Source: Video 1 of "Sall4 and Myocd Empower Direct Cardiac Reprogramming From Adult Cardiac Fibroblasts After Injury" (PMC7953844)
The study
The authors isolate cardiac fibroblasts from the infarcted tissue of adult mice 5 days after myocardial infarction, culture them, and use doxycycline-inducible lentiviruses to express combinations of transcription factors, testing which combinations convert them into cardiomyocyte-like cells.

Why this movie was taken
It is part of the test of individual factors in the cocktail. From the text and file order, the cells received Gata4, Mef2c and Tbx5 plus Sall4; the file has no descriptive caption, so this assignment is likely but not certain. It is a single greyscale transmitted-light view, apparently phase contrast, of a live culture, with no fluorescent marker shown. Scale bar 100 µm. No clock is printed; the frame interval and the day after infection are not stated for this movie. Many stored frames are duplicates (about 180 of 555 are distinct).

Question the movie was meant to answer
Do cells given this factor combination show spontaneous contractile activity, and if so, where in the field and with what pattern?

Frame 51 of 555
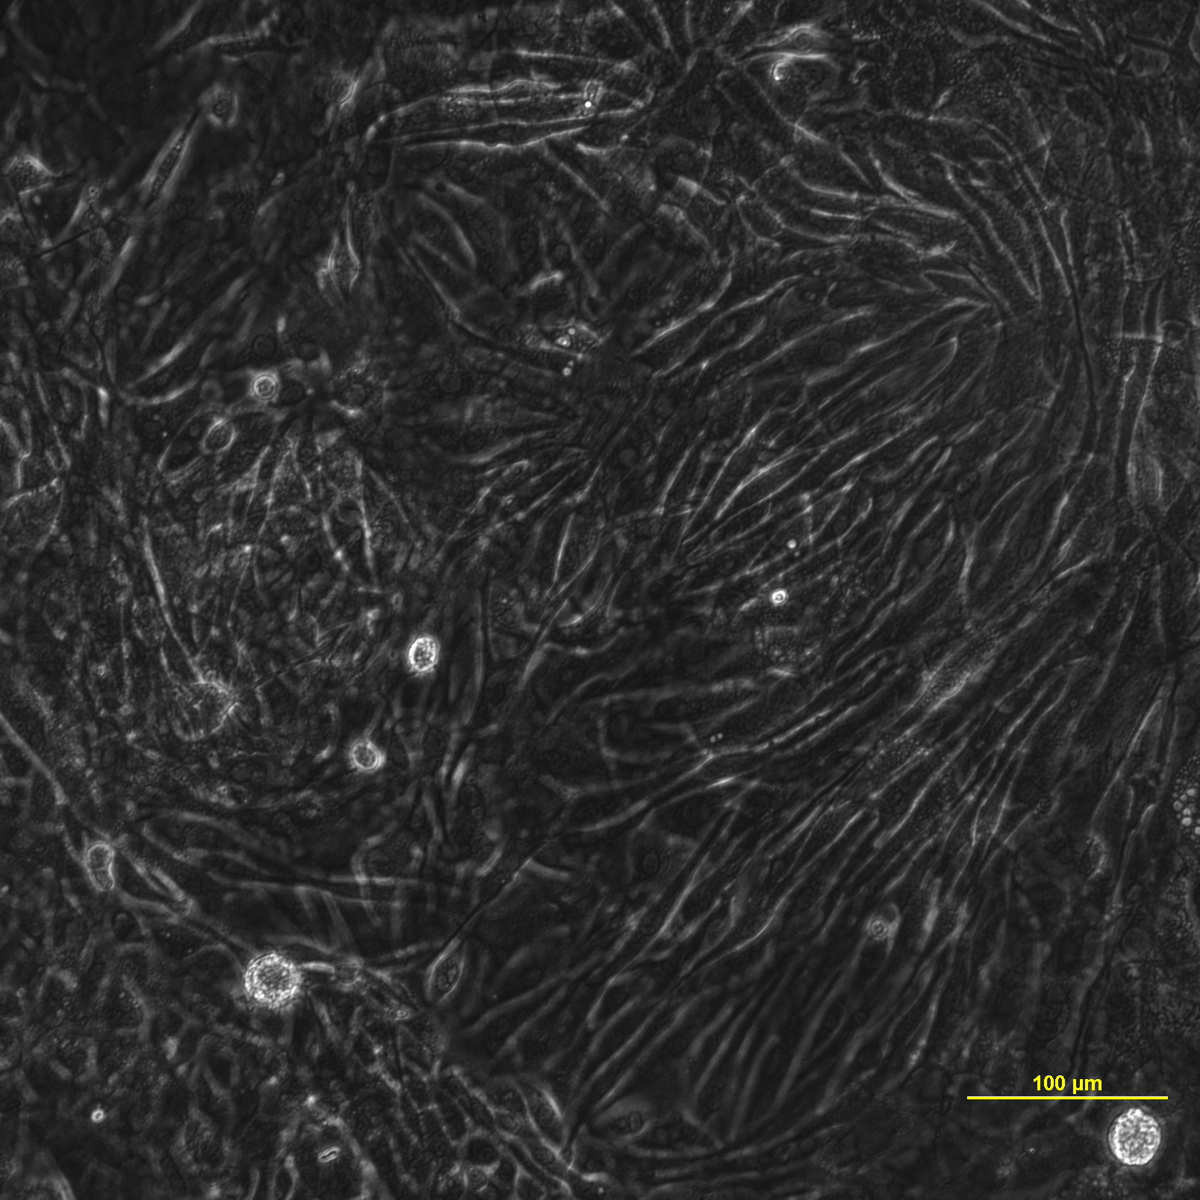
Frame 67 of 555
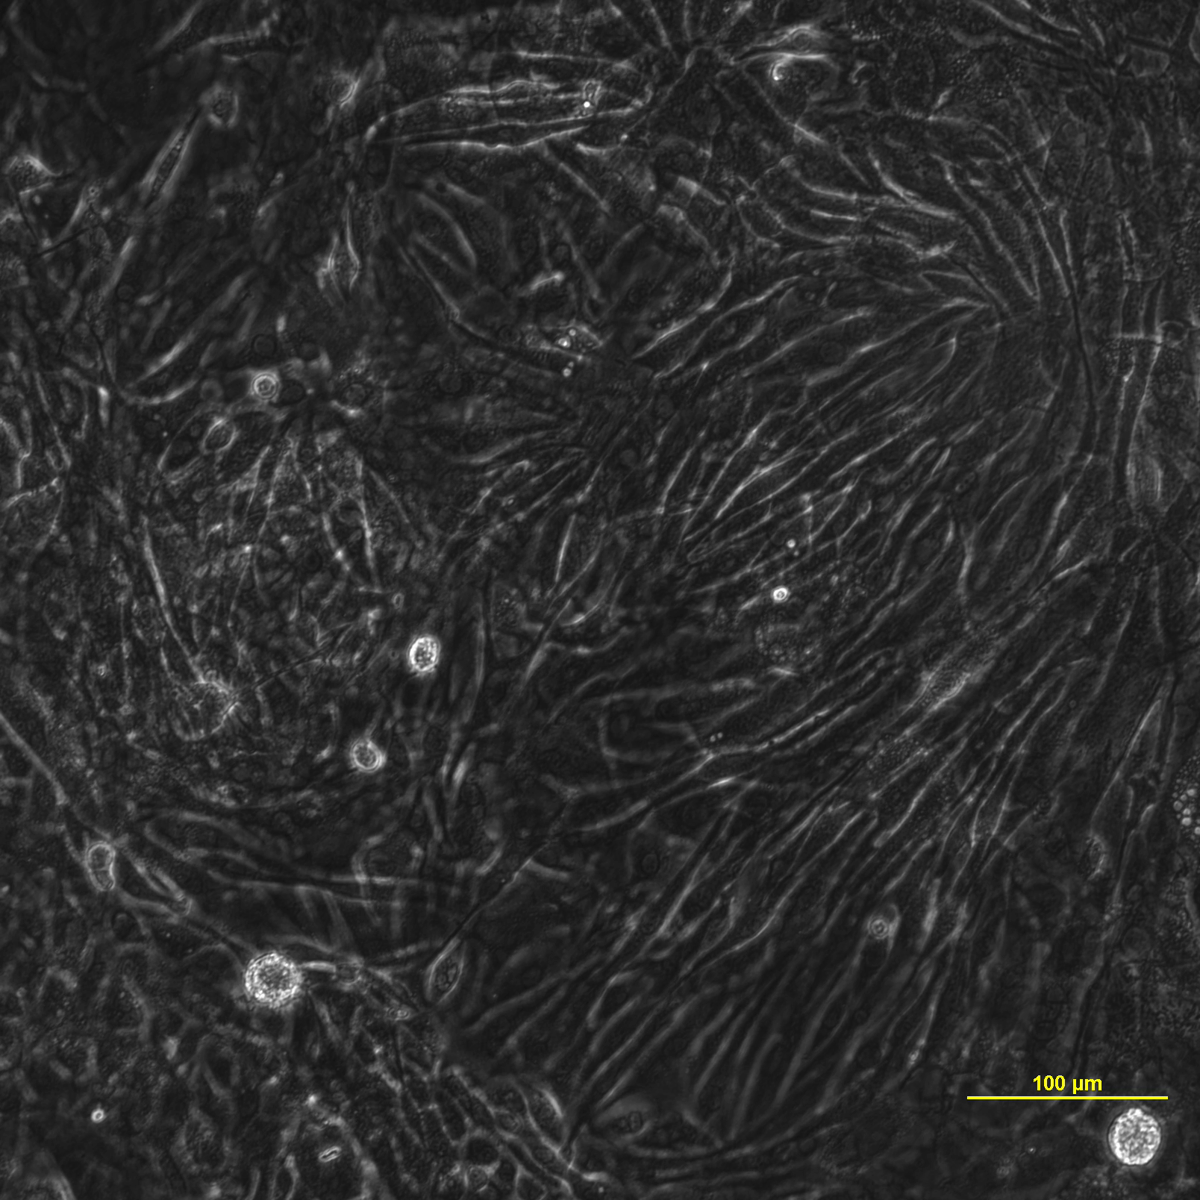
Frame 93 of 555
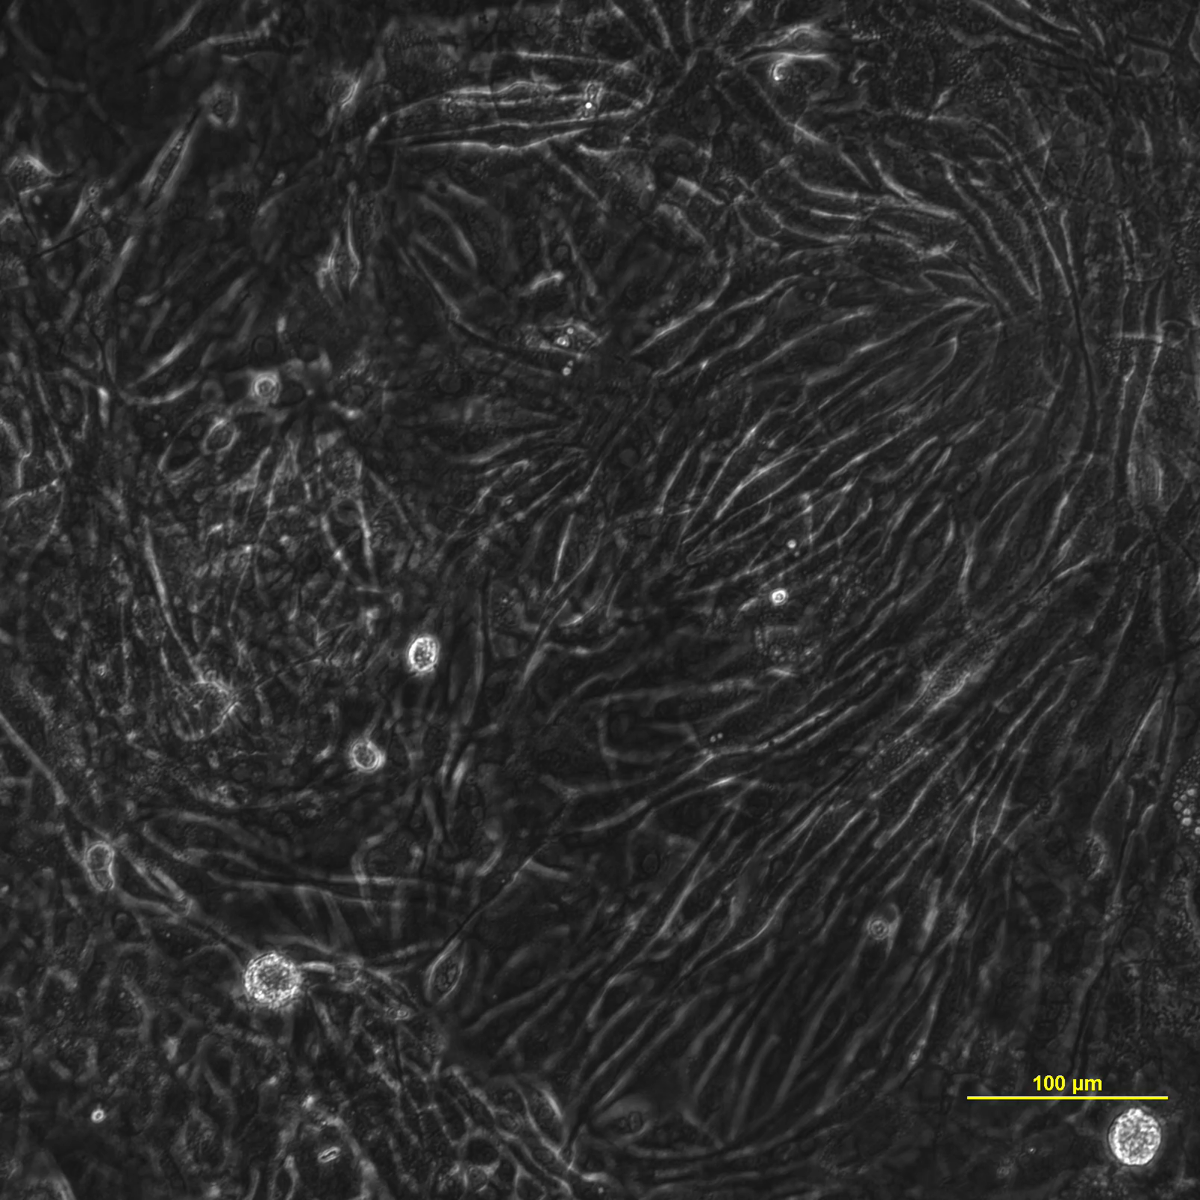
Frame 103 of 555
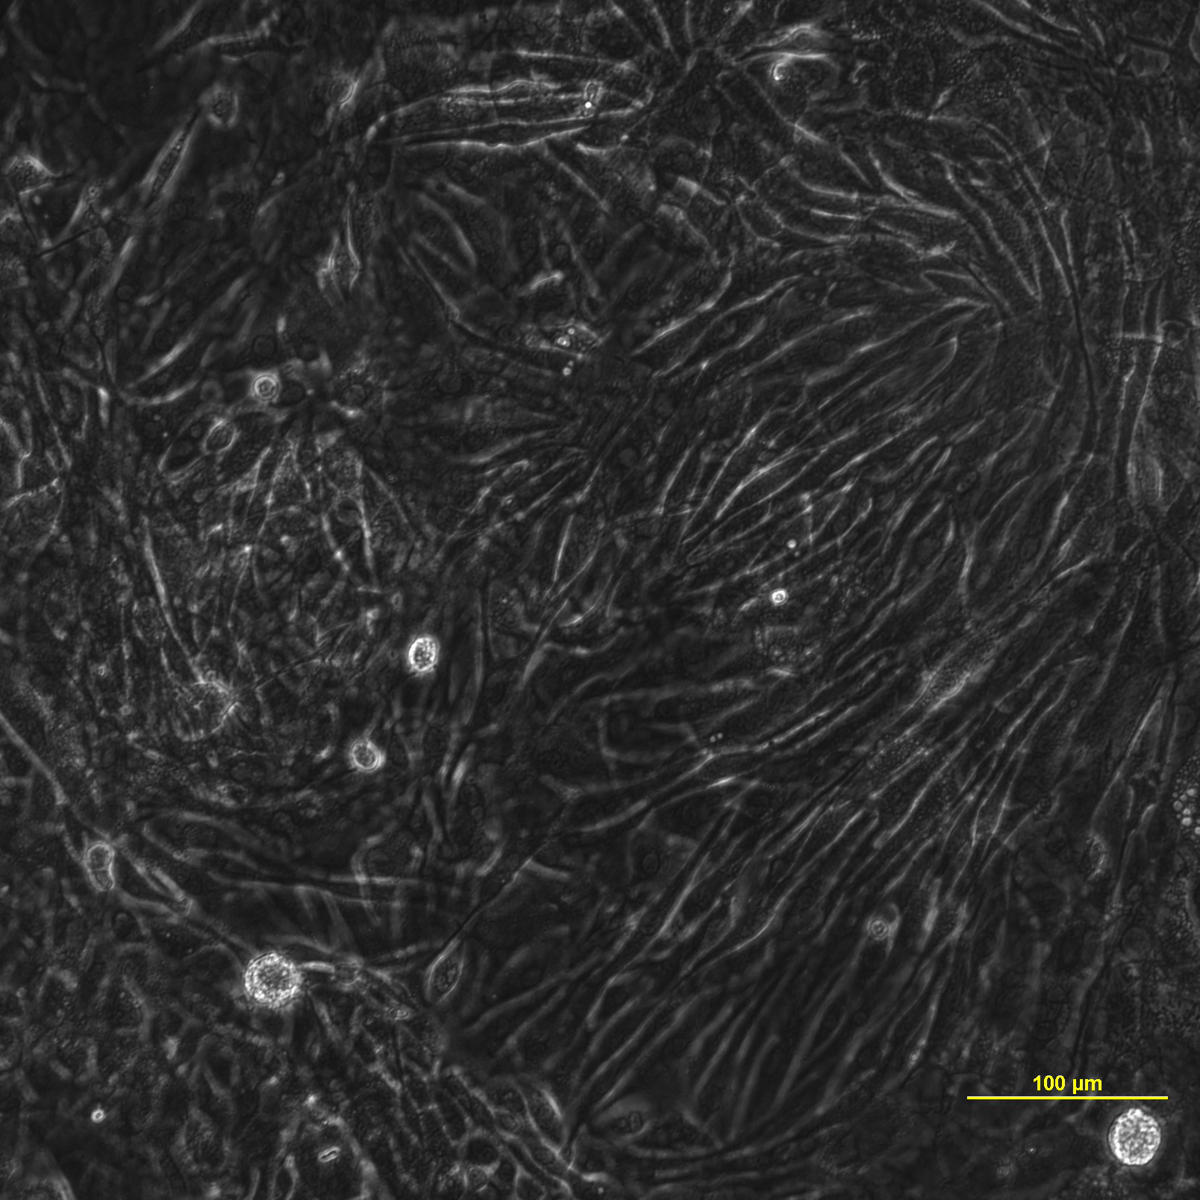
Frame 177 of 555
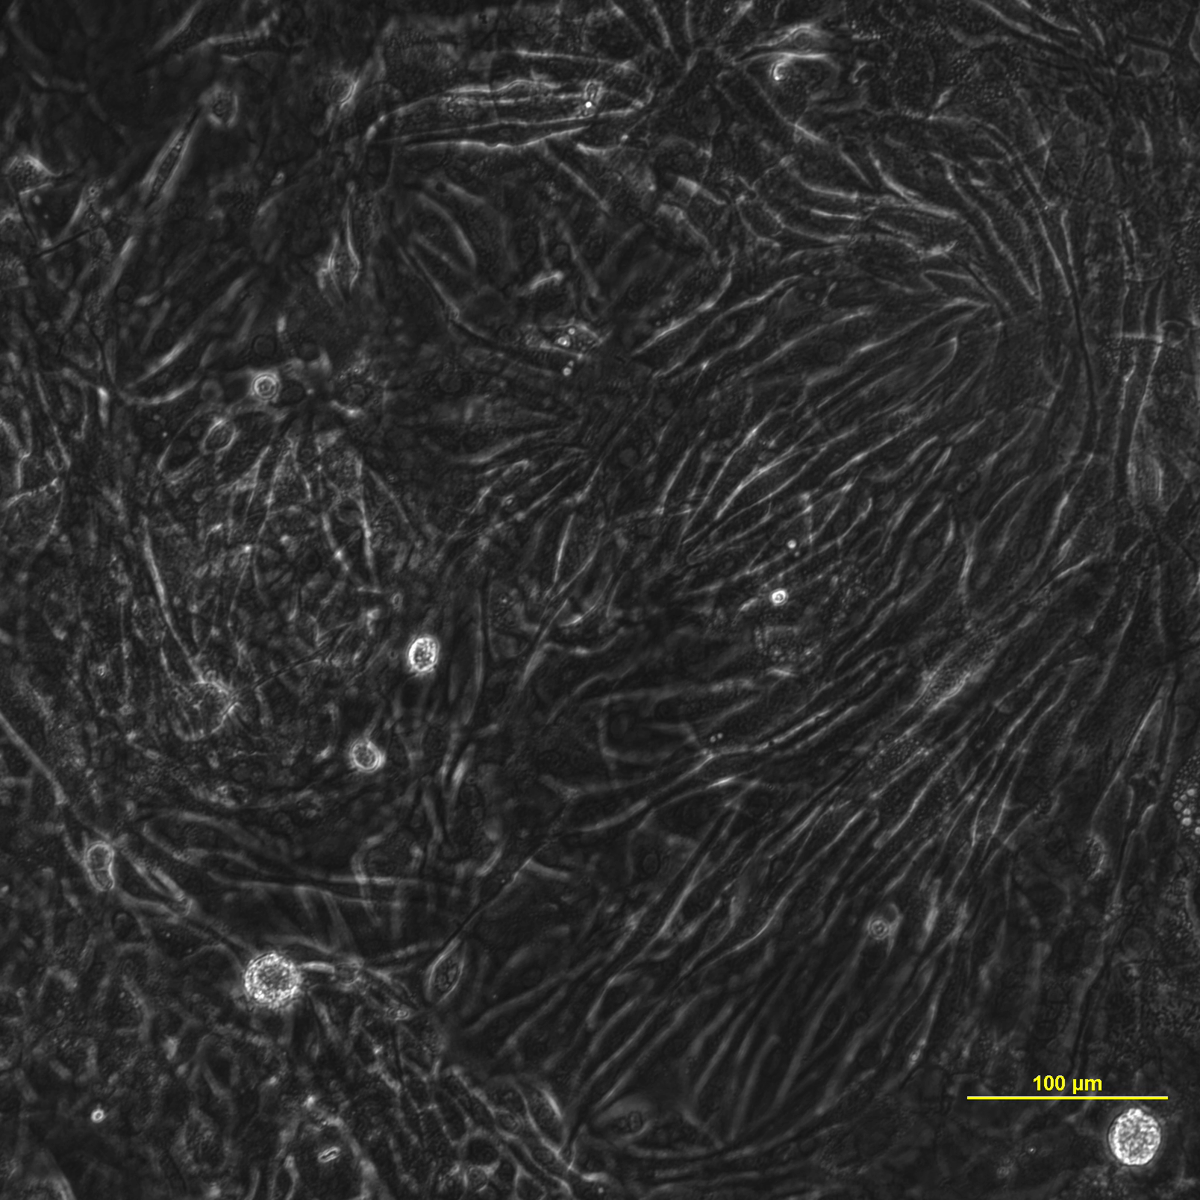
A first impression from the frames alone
A small twitch leads the first three bundle beats by the same 46 frames, then comes early before the fourth without shifting the beat. The noted twitch onsets are about 11, 168, 325 and 455. The bundle onsets are 57, 214, 371 and 529. The leads are therefore about 46, 46, 46 and 74 frames. Three equal leads suggest that the twitch is tied to the bundle's cycle, as a pacemaker precursor or a fixed-phase spontaneous calcium release would be. The fourth twitch comes about 28 frames early (three picture renewals), yet the bundle still beats 158 frames after its last beat. This argues that the twitch does not trigger the beat and is more likely a weakly coupled follower or a second oscillator entrained for a while. The patch does not beat between the early twitch and the pauses before it, so the patch does not explain the shift. The twitches are only about 0.5–0.7 µm and are sampled about every nine frames. The lead comparison is arithmetic on the earlier measurements; the mechanism is inference.

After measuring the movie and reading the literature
A small cell group twitches between shared beats
In one sheet of heart-like cells made from scar fibroblasts, a small spot made one extra twitch before each of four large shared beats without spreading to them; its timing was not constant, and why it twitches was not tested.

No mechanism can be tested in this file: it has no calcium or voltage signal, only four events, and a new picture about every nine stored frames. What follows separates the movement seen from its cause.

A sheet of spindle-shaped, heart-like cells makes four large shared beats, 157-158 frames apart. One group about 50 um across twitches before each of them. All four twitches are real: with templates built from the other three, each stands 21-33 standard deviations above 22 quiet pictures, in the same field, and not at codec keyframes. All four stay local; two distant bundle regions remain at resting level.

The reported equal leads do not hold. The first twitch is already half developed in frame 1, so its lead is at least 56 frames, not 46. Rough centres give leads of about 54, 49, 49 and 76. The fourth twitch did come early without shifting the beat, but that is one case of four.

The twitch probably does not trigger the beat. Other tissue moves before the group's own pattern in three of four beats; the first beat cannot be ordered. One onset map put the group early in beats 2 and 3, which I attribute to contamination by the preceding twitch.

A new test narrows the idea of an independent oscillator. After subtracting the motion of the surroundings, a twitch-like component returns in four of four bundle beats at 0.59-0.88 of twitch size, though the fields match only moderately (0.38-0.53). The group therefore probably follows the bundle and also makes an extra twitch, but pull by neighbours is not excluded. In simulation an uncoupled oscillator gives three near-equal leads in 15-43% of runs, but those plus the early fourth in under 5%. Timing from the previous beat is now slightly favoured (about 40%), against an independent focus (30%) and entrainment with a slip (20%). Delays from the previous beat also vary (111, 111, 84 frames), so none fits perfectly.

Movies 2-4 could not resolve so small a twitch. The calcium movie, another cocktail, showed no extra events.

The paper reports beating but not this, in the text passages and Figures 1, 2 and 7; supplement pages 2-10 were not viewed. The nearest opened paper shows loss and recovery of synchrony in fibroblast-linked cardiomyocytes (PMC3123623). What is left is modest: one locally twitching group in one reprogrammed sheet.

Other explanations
1. Timed from the previous beat (about 40%, within the best explanation). For: one twitch after each of 3 complete beats; 4 of 4 beats contain a twitch-like local component, so the beat probably enters the group. Against: delays of about 111, 111, 84 frames although the preceding bundle intervals are equal.
2. Independent oscillator (about 30%, within the best explanation). For: variable lead; twitch intervals about 165, 156, 131 while the bundle is steady; an uncoupled model gives three near-equal leads in 15-43% of runs. Against: the same model gives three near-equal leads plus the early fourth in only 3.6-4.7%; probable participation in 4 of 4 beats argues against full independence; the intervals do not 'march' at a constant value.
3. Fixed-phase entrainment followed by a slip (about 20%). For: leads 2 and 3 agree; uniformly random phase gives three leads within one picture in 2.4%, though that used the reported equal leads. Against: lead 1 is longer, so the locked run is at most 2 cycles.
4. Precursor that triggers the beat (about 5%). Against: no spread in 4 of 4, other tissue first in 3 of 4, lead about 49-76 frames.
5. Passive pull by neighbours during the twitch (about 4%). Against: bundle at rest in 4 of 4; the movement is centred on the group. Wider motion at top and left accompanies twitch 3, so it is not wholly excluded there.
6. Noise or compression (under 1%): z 21-33 in 4 of 4.

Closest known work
Nearest opened: PMC3123623. Cardiomyocytes linked by fibroblasts on a chip synchronise, lose synchrony for fewer than 30 beats and regain it. Same: incomplete coupling in a mixed cell network. Different: primary cells, electrical recording, no repeated local extra twitch. Left as new: 4 local extra twitches between steady shared beats in one reprogrammed sheet.
PMC5059139 (opened): asynchronous calcium oscillations in single cells of the embryonic cardiac crescent before beating; no contraction.
PMC6800441 (opened): counts beating loci and calcium-oscillating iCMs; no timing between loci in the passages read.
Abstract or opening only, not opened: PMC5684290 (stable cell sets rhythm in coupled cells), PMC5877903 (model of distributed automaticity), PMC12900431 (phase resetting in hiPSC cardiomyocyte spheroids), PMC12666964 (criteria of ventricular parasystole).

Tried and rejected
Keyframe or compression artefact. Whole-field drift (median shift at most 0.1 px). Equal leads as proof of coupling. Twitch group as lead site. The automatic list of between-beat foci was not used as a count because its running baseline makes false rebounds. The onset map gives -1.2 and -0.7 pictures inside the twitch box for beats 2 and 3, which taken at face value would put the group early; I attribute this to the preceding twitch in the baseline and neighbour pull, and used the template instead. A check returned nothing and was replaced by; Movies 2-4 were too noisy or saturated for a sub-pixel twitch.

